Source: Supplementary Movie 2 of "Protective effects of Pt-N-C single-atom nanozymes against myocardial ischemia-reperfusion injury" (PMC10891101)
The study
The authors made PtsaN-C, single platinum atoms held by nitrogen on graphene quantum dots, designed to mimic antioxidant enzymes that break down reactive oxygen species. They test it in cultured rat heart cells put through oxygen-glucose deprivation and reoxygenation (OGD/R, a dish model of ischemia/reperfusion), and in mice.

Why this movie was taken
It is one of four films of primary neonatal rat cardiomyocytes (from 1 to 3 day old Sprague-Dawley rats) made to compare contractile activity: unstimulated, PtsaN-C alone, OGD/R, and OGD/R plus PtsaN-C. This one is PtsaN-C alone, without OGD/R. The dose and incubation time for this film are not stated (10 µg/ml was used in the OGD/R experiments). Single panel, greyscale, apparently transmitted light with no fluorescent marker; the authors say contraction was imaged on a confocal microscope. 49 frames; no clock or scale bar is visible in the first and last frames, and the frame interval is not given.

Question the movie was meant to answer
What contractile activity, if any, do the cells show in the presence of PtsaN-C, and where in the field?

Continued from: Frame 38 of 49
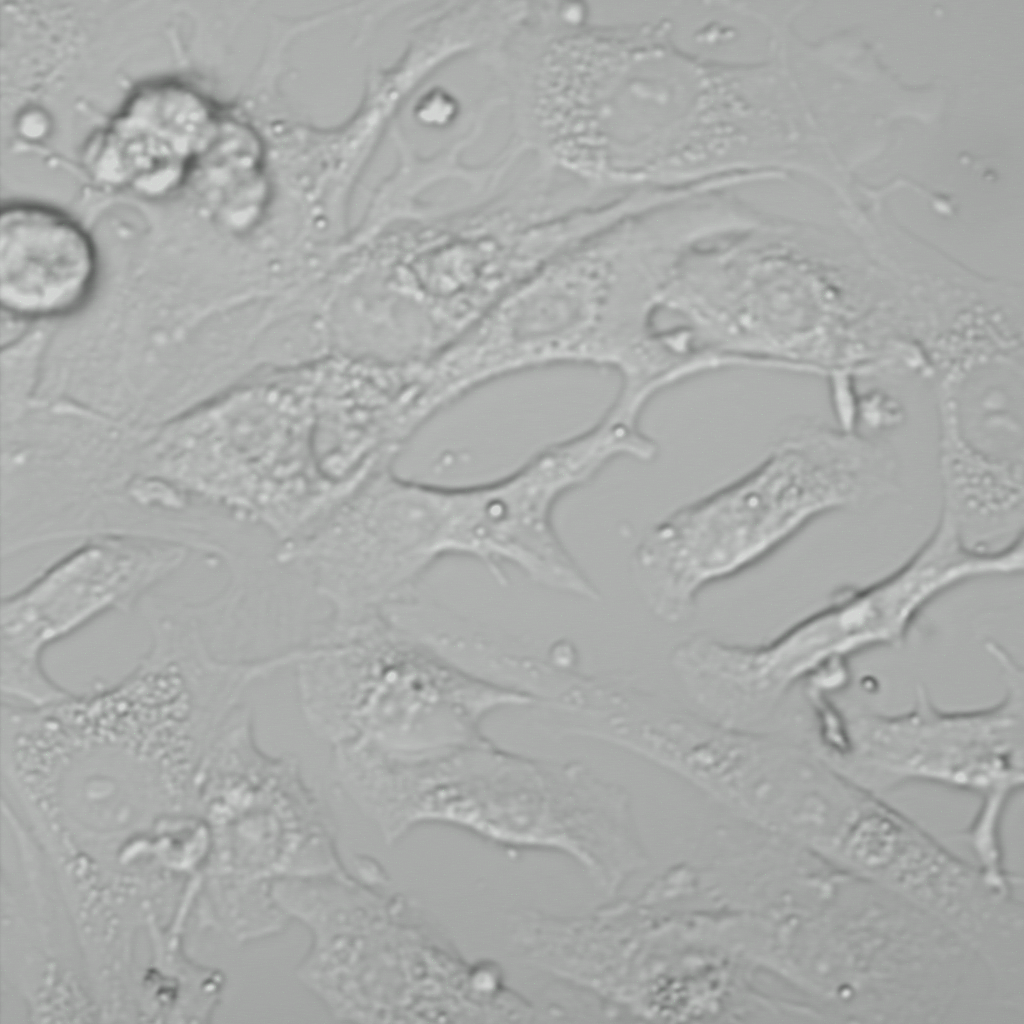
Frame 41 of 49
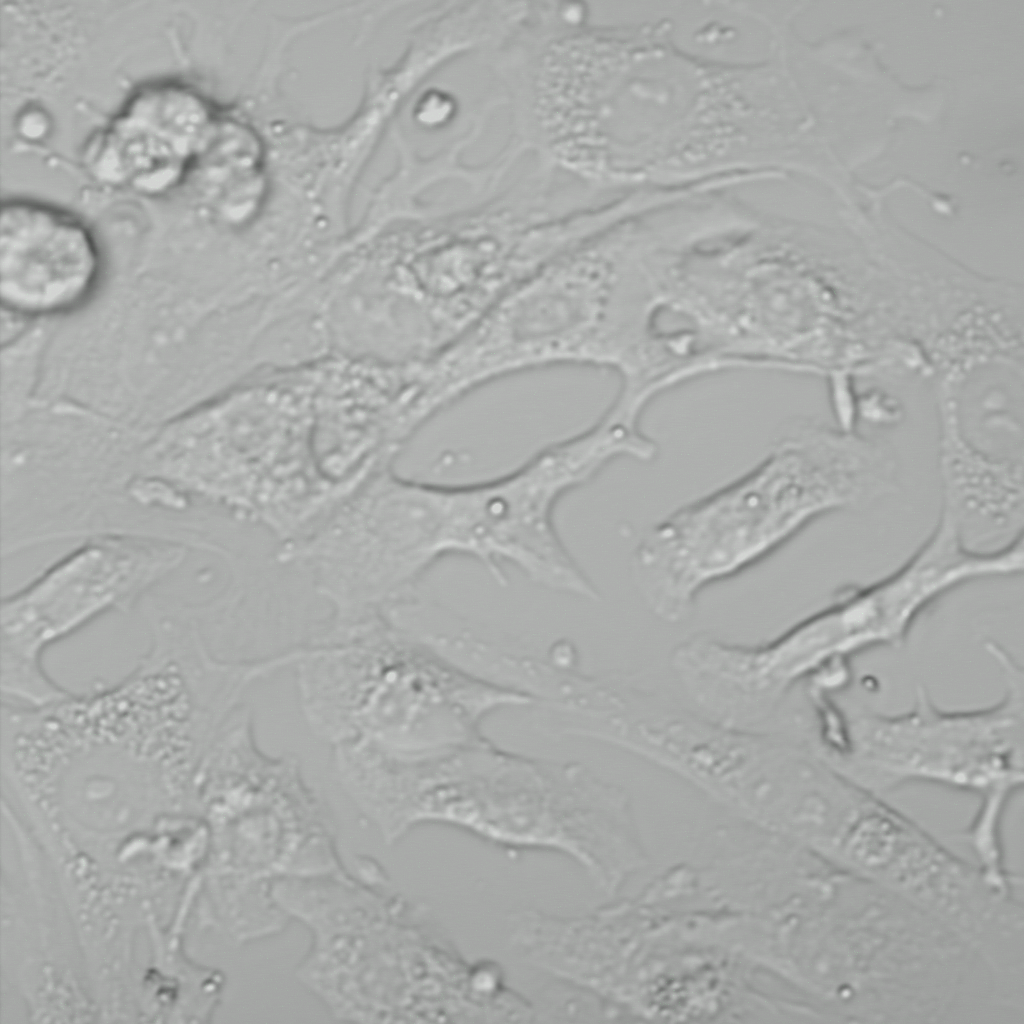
The upper sheet contracts again at the end of this interval. The large rounded cell bulges and turns angular, the broad flat cell is pulled taut so that its ridge fades, and the cell at the upper right of the oval gap shifts as a whole, opening the space in its folded margin. The gap narrows as the cell below draws its rim inward, so this is not local remodelling of one margin. The pattern closely repeats frame 12, which makes a bleb or a rocking cell a poor explanation and recurrent myocyte contraction a good one.

Movement begins along a straight level through the rounded clump: its upper part keeps its place while the lower part of the smaller lobe shifts, as expected when a beat starts during a line-by-line scan. The branched cell, recorded later, is displaced slightly toward its branches, and the isolated straight-sided cell moves barely at all; both were probably already relaxing. The clump may contract itself or ride on the sheet. No return has been seen yet.

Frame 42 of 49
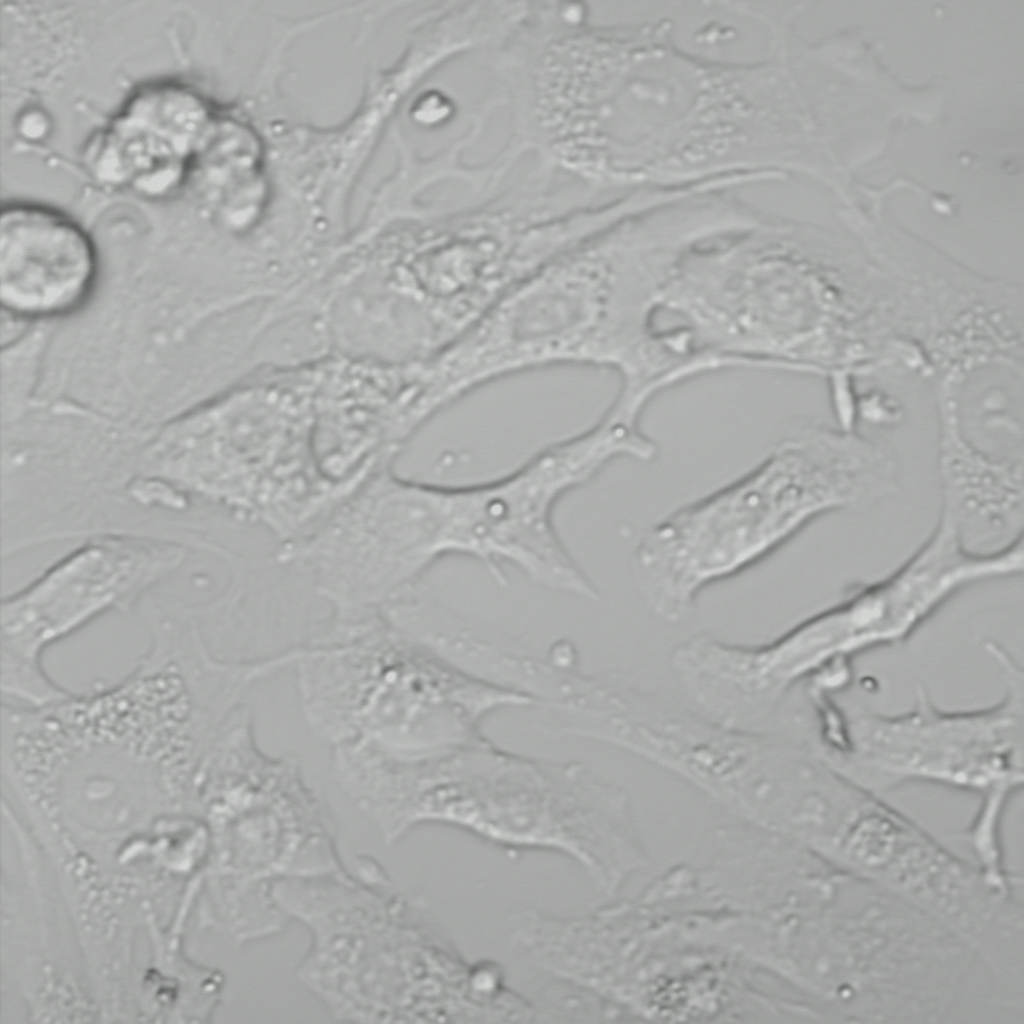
The upper sheet relaxes: the large rounded cell springs back to a smooth curve, the folded margin and the oval gap return, and the flat cell's wavy ridge reappears as tension falls. This repeats the recoveries at frames 13 and 29.

The branched cell contracts again while the sheet is at rest. Its bright central mass moves clearly toward its branches, to about half the distance it covered in the frame 23 beat, and its flank material follows, while the free bead stays put. The displacement shrinks toward the lower part of the cell, so the scan probably caught a contraction already giving way to relaxation. No other cell shows a comparable movement, and the isolated straight-sided cell stays still. As at frame 29, the branched cell beats alone within about 1.3 scans of a beat in the sheet. Two such pairings hint at a delayed extra beat or a separate pacemaker, but cannot distinguish them, and a pull from a neighbour beyond the field remains possible.

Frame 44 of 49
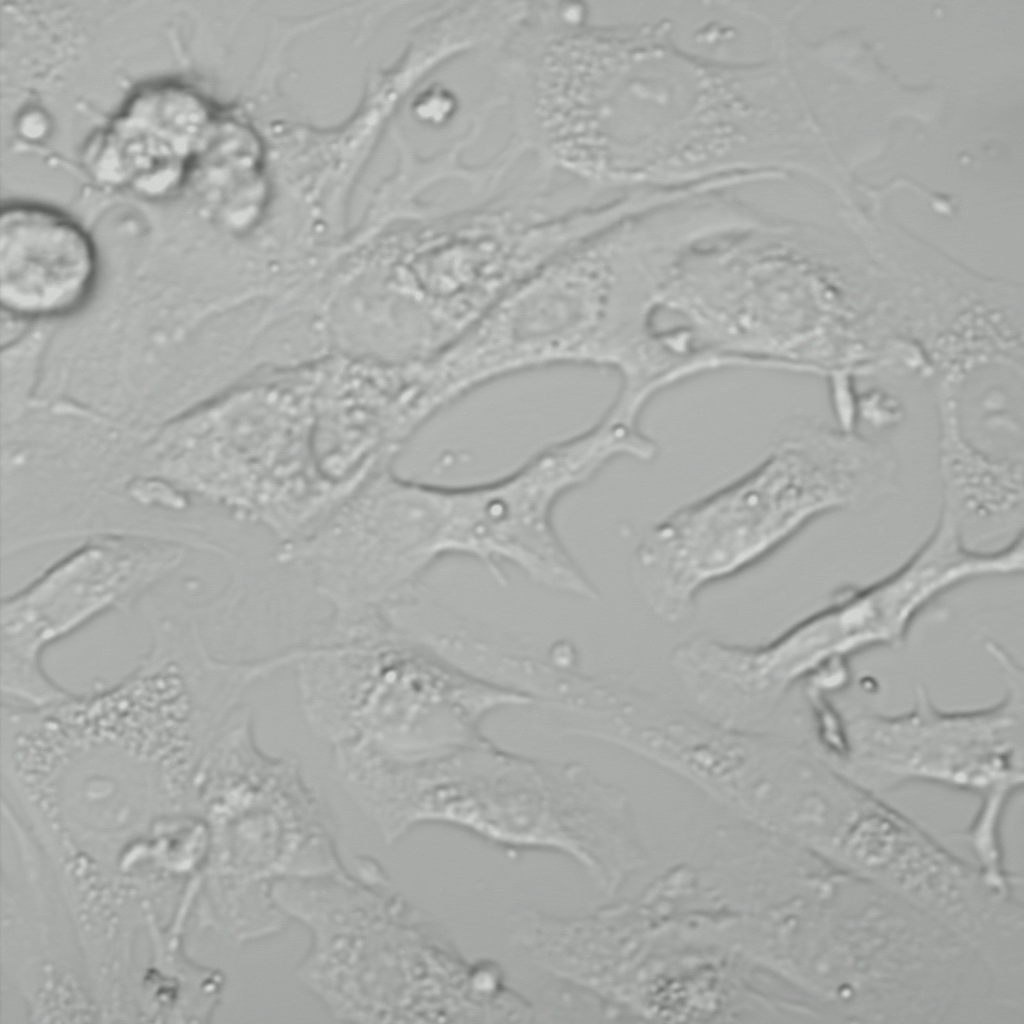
The branched, elongated cell relaxes from its solitary beat. Its bright central mass slides back toward the anchored foot in the first frame after the shift, the arm bends back into its curve with a sharper corner, and the cell then holds that position. The material on its flank moves back too, while the free bead beside it stays put. Three large excursions along the same axis, each followed by recoil, make recurrent contraction far more convincing than migration or ruffling. The first came with movement of other cells and the last two came alone, so this cell can follow the network and also beat independently. A neighbour pulling the arm is still possible.

The large rounded cell stays smooth and the wavy ridge in the adjoining flat cell persists, so the upper sheet is slack between beats. Nearby, the small bright fold closes toward a ring, continuing its slower changes. The isolated straight-sided cell and the cells around the oval gap hold still.

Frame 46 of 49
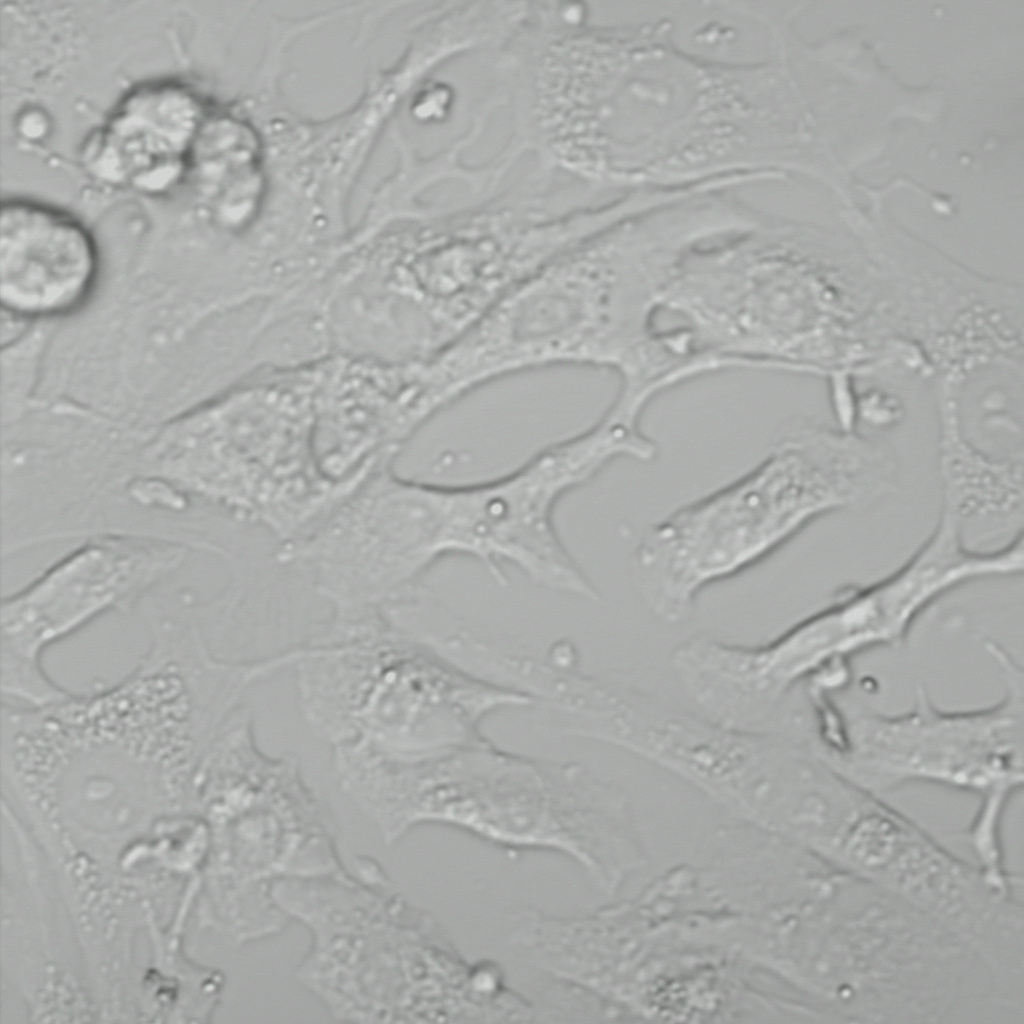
A beat moves through the upper network at the end of this interval, most strongly in the rounded clump and the granular flat cell beside it. Both lobes of the clump shift together with the flat cell's granules and straight arm, and the large rounded cell is displaced less. Below, the cell at the upper right of the oval gap and the rim beneath the gap move slightly, and the branched cell less still. Shared movement of attached and rounded cells within one frame fits a coordinated contraction better than loose bodies rocking, although the rounded lobes may simply ride on the contracting cell beneath.

The movement starts at the top of the clump and fades steadily downward. That gradient need not mean weaker contraction lower down: if the frame was scanned line by line, the lower cells were recorded progressively later in relaxation. The wavy ridge of the flat sheet was therefore probably recorded when tension had mostly fallen, which would explain why it is still visible.

The small refractile body above the network also changes outline, but it has done so between beats and is not a guide to contraction. The bright fold by the clump opens into an arc.

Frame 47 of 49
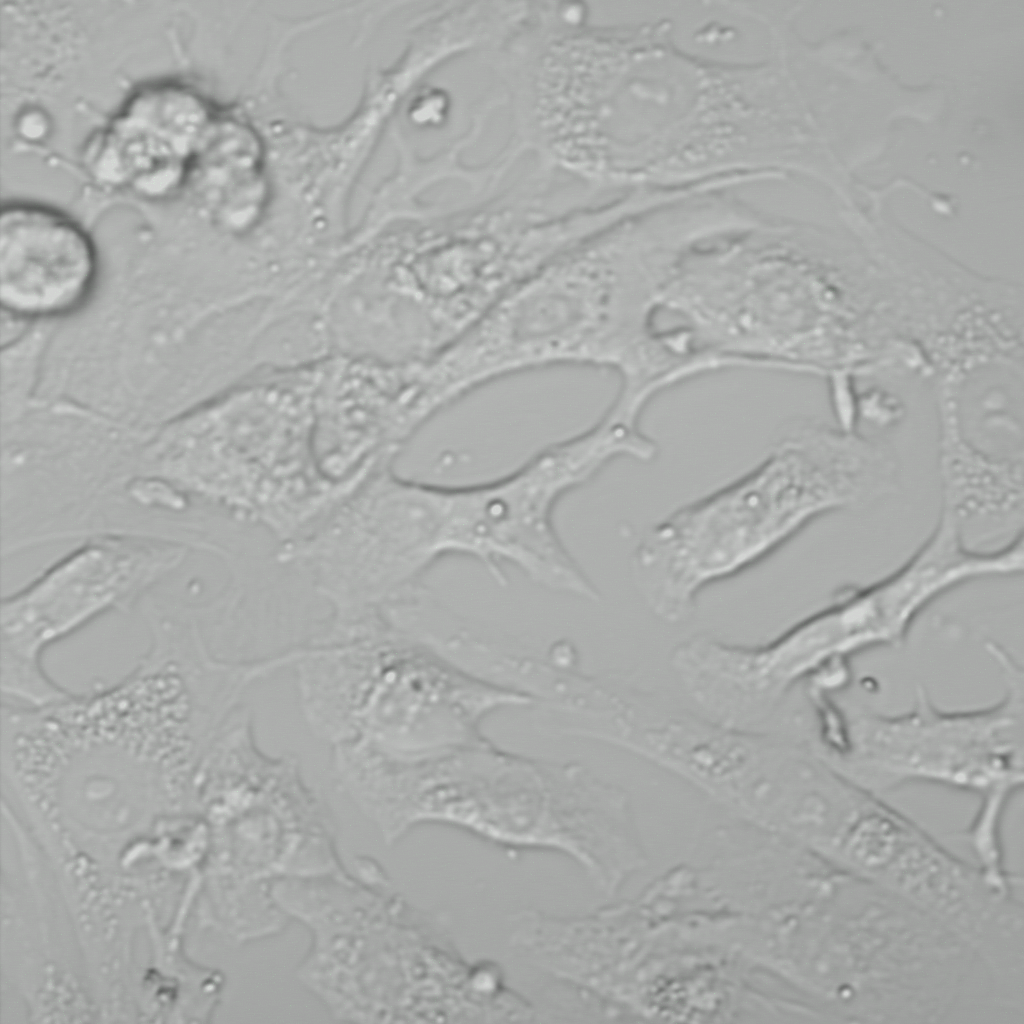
The upper network relaxes from its beat. Both lobes of the rounded clump, the granules and straight arm of the flat cell beside it, and the large rounded cell return together to their resting places, and the rim below the oval gap settles back. The shared, complete return within one interval fits elastic recoil of contracted cells and of whatever rides on them, and makes passive rocking of loose bodies unlikely for this movement. Whether the clump's own cells shorten, or only the spread cell beneath them, remains unclear.

The branched cell is at its relaxed length, and this time it gives no solitary extra beat in the frame after the sheet's contraction. The isolated straight-sided cell and the wavy ridge of the adjoining flat cell also hold still.

The small refractile body above the network changes outline again while the cells are at rest, so it is probably rocking loosely. The nearby fold opens into a thinner, wider arc, a slow change that need not depend on the beat.

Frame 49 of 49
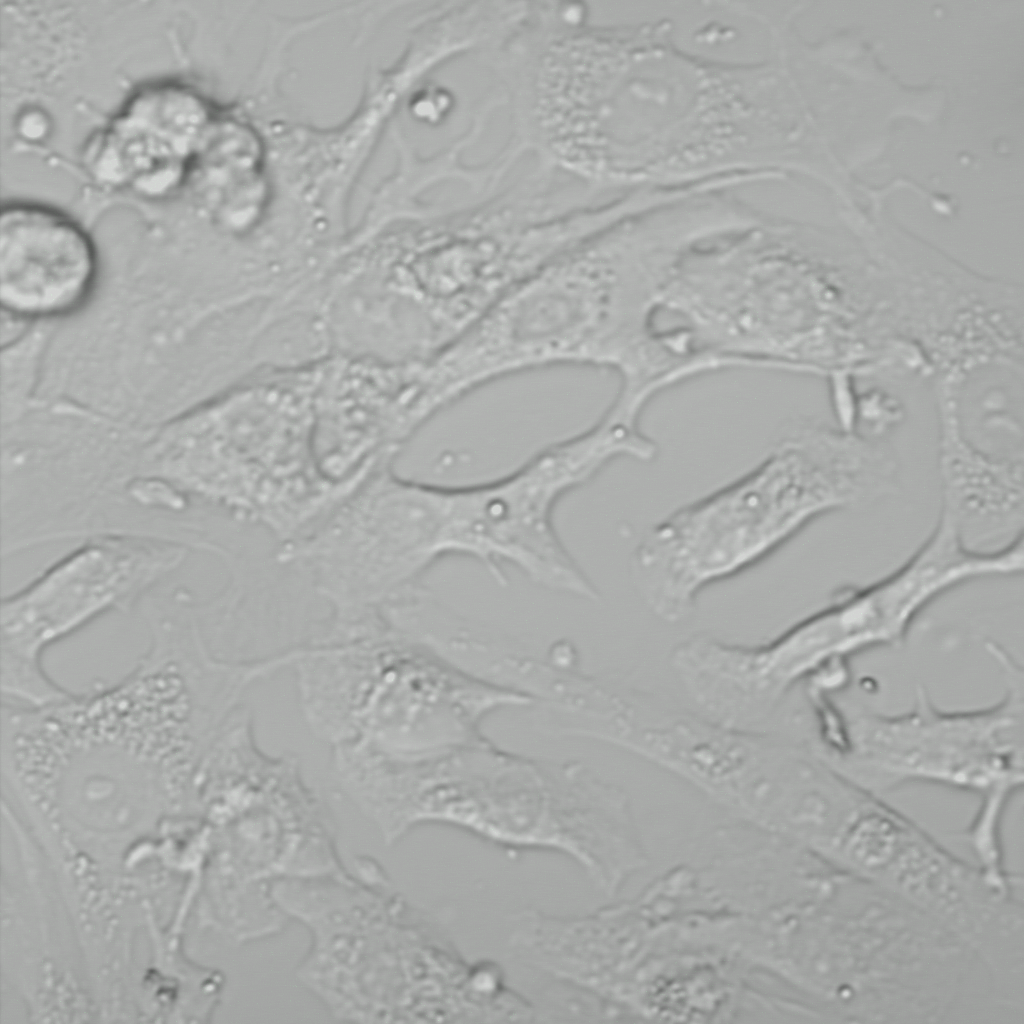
The attached cells end the film at rest. The branched, elongated cell keeps its bright central mass and curved arm in place, and the isolated straight-sided cell, the rim of the oval gap and the wavy ridge in the flat sheet also hold still. Only loose surface material moves: the fold beside the lower-left myocyte goes from a loop to a more jagged shape while both cell bodies hold still, and the small refractile body above the network changes outline again. Both probably reflect tethered membrane or debris, not contraction.

Across the film, contraction with PtsaN-C present is clear and recurrent. Six beats moved several cells within the same frame (frames 1, 12, 23, 28, 41 and 46), and each had recovered by the next frame. The flat cell beside the clump twitched with no wider movement at frame 4, and the branched cell beat alone at frames 29 and 42. Because each frame seems to be scanned line by line, different beats reveal different strips of the same network, so their patchiness need not mean that activity is local. The unknown scan time prevents a rate, and this film alone cannot attribute either the beats or the pauses to PtsaN-C.

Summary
Neonatal heart cells twitch when depolarisation admits calcium, the sarcoplasmic reticulum releases more, and myofibrils pull on adhesions and neighbours; calcium removal then lets the cells recoil. That cycle is known from other work; calcium and voltage were not imaged here. Times are frame numbers only.

Six brief beats each moved several cells and had largely recovered by the next frame: the lower cells at 1, the upper sheet at 12, the branched and straight-sided cells and others along the same level at 23, the upper sheet at 28 and 41, and the rounded clump and neighbouring cells at 46. During sheet beats the oval gap narrowed and the flat cell's slack ridge was pulled taut. Three further twitches were local: the flat cell beside the clump at 4, and the branched cell at 29 and 42. Otherwise the cells rested while surface folds and loose bodies changed shape. No lasting contracture appeared.

Each beat starts along one straight level crossing separate cells, sometimes cutting through a single cell, and fades downward. A line-by-line confocal scan explains this: raster imaging records parts of a frame at different times, so motion warps it (known for retinal scanners [PMC6201912]). Each strip is therefore a slice of a wider beat, not a patch of active cells.

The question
The movie answers whether cells contract and partly answers where. With PtsaN-C present, contraction is recurrent and involves cells across most of the field, including the isolated straight-sided cell, whose lower edge and foot move at 23. Widely separated cells begin to move within about one hundredth of a scan at 23, so they are close to synchronous. Which cells generate force and which are pulled is not resolved. The recorded network beats are unevenly spaced, at roughly 5 to 13 scans, but scan time and any gaps between scans are unknown, so rate and regularity cannot be given in seconds. Amplitudes cannot be compared between cells recorded at different stages of a beat. The companion films also show brief, strip-like movements: broad ones in the unstimulated film, mostly single cells or strands after OGD/R with or without PtsaN-C. One field each and unknown frame intervals do not allow a PtsaN-C effect, harmful or beneficial, to be inferred.

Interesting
1. The scan draws the twitch in space. Movement rises sharply, is largest over roughly the next tenth to fifth of a scan, and is nearly gone by about two fifths. Twitches are thus much shorter than the recorded pauses. Fairly sure of the shape, unsure of seconds. Test with a fast line scan through one cell, or a camera recording every pixel at once.

2. The branched cell's solitary beats at 29 and 42 each follow a network beat by up to about 1.3 scans, but none was seen after 12 or 46. It may have its own pacemaker or a delayed afterdepolarisation. One cell in the unstimulated film also moves alone one to two frames after network beats, so this need not be a PtsaN-C effect. Low confidence, given few pairs. Test with fast calcium or voltage imaging and pacing.

3. The straight-sided cell looks isolated yet moves with the network at 23. It may be coupled through thin processes or flat cells; in other cultures fibroblasts can connect cardiomyocytes electrically [PMC3123623]. Passive pulling through shared contacts is an alternative. Fairly sure it moves, unsure whether it shortens by itself. Test with gap-junction block, calcium imaging and troponin T staining.

